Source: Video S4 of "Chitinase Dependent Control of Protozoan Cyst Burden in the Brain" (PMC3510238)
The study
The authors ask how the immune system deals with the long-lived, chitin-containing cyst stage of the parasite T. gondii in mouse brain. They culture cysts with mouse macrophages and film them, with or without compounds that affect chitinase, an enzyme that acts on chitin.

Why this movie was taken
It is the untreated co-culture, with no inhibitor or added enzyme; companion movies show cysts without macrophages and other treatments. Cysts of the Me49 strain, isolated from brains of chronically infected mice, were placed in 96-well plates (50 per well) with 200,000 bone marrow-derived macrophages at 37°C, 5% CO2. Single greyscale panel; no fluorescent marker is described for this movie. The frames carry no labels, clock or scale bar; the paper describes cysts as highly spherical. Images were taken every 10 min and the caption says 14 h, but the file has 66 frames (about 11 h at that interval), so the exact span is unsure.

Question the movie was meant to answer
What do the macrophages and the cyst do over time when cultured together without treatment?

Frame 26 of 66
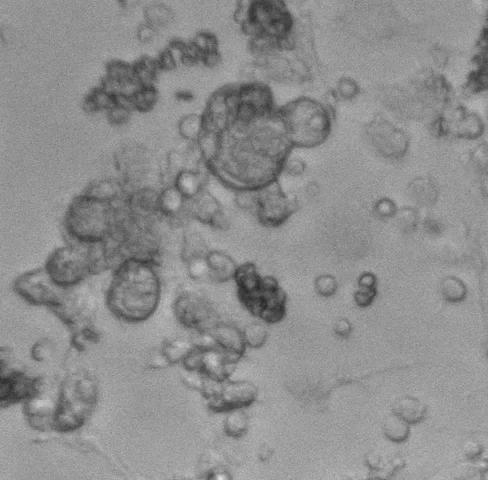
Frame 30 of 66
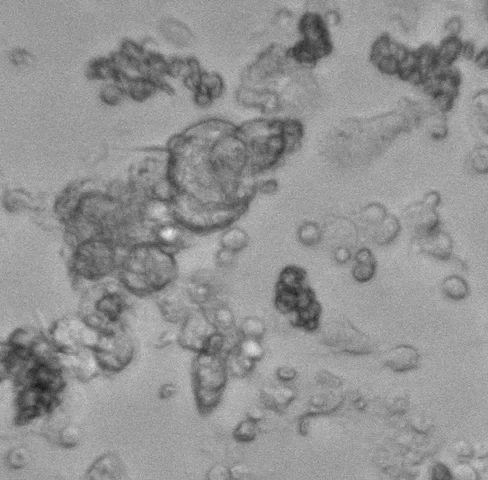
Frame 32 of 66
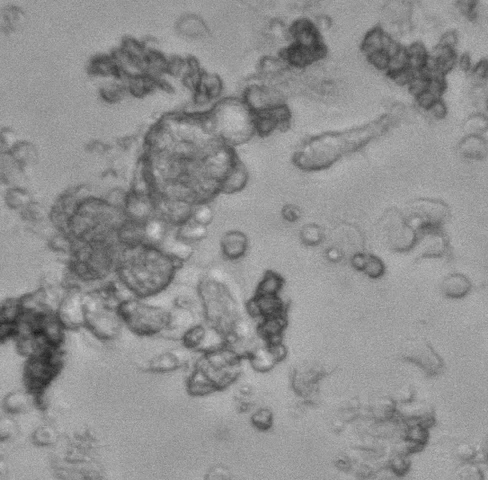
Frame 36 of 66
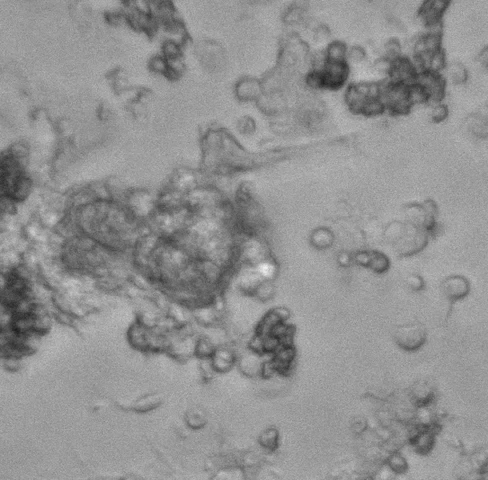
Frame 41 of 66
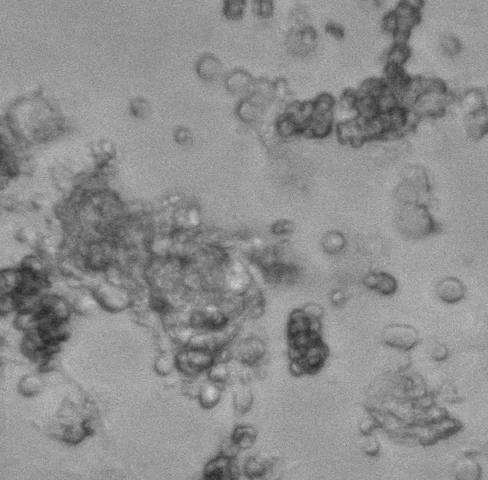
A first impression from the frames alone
A clear body sits over an apparent notch in the rim just before the full rim is lost. Seen: after hours of contact the core is still sharply bounded at frame 34. A bright, clear round body has appeared on its upper side (frames 32-34), and at frame 34 the rim beneath it dips, so the outline looks two-lobed. By frame 36 the clear body and the complete circle are gone and the core bulges unevenly, with only part of a dark edge left. Inference: the wall may have failed first at one local site, with the clear body as a fluid-filled hernia or a macrophage bleb pressing there, rather than being digested evenly. Alternatives are an unrelated bleb, two overlapping cell margins imitating the notch, or crowding that hides an intact wall. The companion cyst with allosamidin turned lumpy and recovered, so only the lasting loss argues for failure.

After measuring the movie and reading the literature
Clear bubble does not mark cyst wall failure
A clear round body does sit on a dented parasite cyst just before the cyst loses its outline among mouse macrophages, but a similar clear cap came and went on the same cyst earlier, and clear bodies also lie beside two cysts that kept their outline, so it is most likely an ordinary macrophage swelling rather than a sign of wall failure.

A Toxoplasma tissue cyst among mouse macrophages keeps a dark, roughly round outline for half of this movie and then loses it. The first reader saw a clear round body on the upper side at frames 32-34, with a dip in the rim beneath it, and asked whether the wall failed there first. No label marks wall or macrophage membrane, so cause and identity are untested; this is one cyst and one loss.

The description is right. The body is present in frames 32-34, outside the rim and beside a dark cell clump. The dent in frame 34 measures 6.3-6.8 px on a cyst about 90 px wide; dents elsewhere in stable traces are about 2-6 px, and 7.5-8.8 px at frame 35 on another side. Rim contrast then halves: 0.152 at frame 34, 0.097 at 35, 0.077 at 36. Field sharpness falls only 5-7%.

The proposed meaning is not supported. Of two clear-body episodes on this cyst, one was followed by loss: the cap of frames 25-27 came and went and the cyst stayed bounded for about nine frames. Under the body the rim is fainter than elsewhere in frames 32-33, which fits a local weakness, but it was just as faint at 25-27 without loss and was not faint at 34 (0.162 against 0.150). A narrow break is not excluded. Clear lobes also lie beside two cysts that stay bounded, with allosamidin (S5, frames 13 and 37) and with AMCase-null macrophages (S7, frames 48-66). Both lack active chitinase, so they show only that such bodies need not mean failure. No rates were established. The best reading, about 72%, is an attached macrophage's lobe or vacuole over a shallow dent or overlapping edges.

How the cyst fails remains open. In the fluorescent companion S10, the red parasite mass is indented beside macrophages at frame 7, recovers its outline at frame 8, then red collapses over frames 8-11 in all sectors; overlying cells can mask red. No opening is seen in either movie.

The paper prints this movie in Fig 4C: the 4:53 panel shows the frame-25 clear cap, the 7:08 panel the cyst after loss. Its text describes macrophages pulling at the wall with and without allosamidin, and argues from fixed brain that parasites escape next to macrophages. The passages read do not comment on the clear body, and the searches found no paper describing it. What remains is a real but probably ordinary feature of macrophage attack.

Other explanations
1. Local wall failure with a fluid-filled hernia at the clear body. For: adjacency, timing, fainter rim under the body in frames 32-33. Against: equally faint rim at 25-27 without loss, rim dark at 34, clear bodies beside bounded cysts, and no contents seen entering the body. About 10%.
2. Local failure elsewhere or under a macrophage, not marked by the body. For: S10's red cyst is indented on the macrophage side at frame 7 (solidity 0.903 against 0.953-0.974 in frames 2-6) before red falls from 184 to 63 units at frame 11. Against: one 2D movie, overlying cells also mask red, red falls in all four sectors, solidity returns to 0.952 at frame 8, and no exit point is seen in either movie. About 30% as the way the cyst fails; compatible with the best explanation.
3. Crowding hides an intact wall after frame 36. For: a partly bounded core is still visible in frames 36-40 and cells pile over it. Against: no full round outline reappears to frame 66, and the paper counts such cysts as destroyed. About 20%; compatible with the best explanation.
4. Even digestion of the wall. Rim contrast shows no gradual fall before frame 34, but it does not measure wall thickness. Cannot tell.
Rivals 2-4 concern the cause of loss and overlap with the reading of the body, so the figures do not sum to one.

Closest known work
PMC3510238 (source, opened): nearest. Same movie, same loss of cyst; proposes macrophage-local escape from fixed tissue; does not comment on the clear body or dent in the passages read. Left as new: only the unexplained clear body over a shallow dent in one cyst, with no demonstrated link to failure.
PMC5027544 (opened, passages): macrophages filmed pulling in and engulfing T. gondii oocysts, with wall rupture seen inside cells; a different wall and a much smaller target.
PMC7159899 (abstract opening only): CD8 T cells enter tissue cysts and start elimination with microglia and macrophage accumulation; in vivo, no live sequence of wall failure.
PMC11140023 (abstract opening only): a parasite chitinase-like protein regulates cyst burden; not macrophage attack.

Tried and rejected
The first drift/focus script failed and was rerun. A whole-field bright-blob detector mainly caught uneven background and was replaced by a cyst-centred count, which misses the frame-32 body and S5 frame 37 and includes bright halos between cells; support only. Disc means at hand-placed points depended on placement and are not used. Contours at frames 37-38 follow a cell pile. Solidity as a warning sign was flat. Red loss in S10 falls in all four sectors over frames 8-11, so it does not localise an exit. My first draft said the rim under the body shows no gap; this is narrowed, because a check gives a fainter rim there in frames 25-27 and 31-33. S3 was not opened because the five-movie limit was used; only its Fig 4B stills were seen.

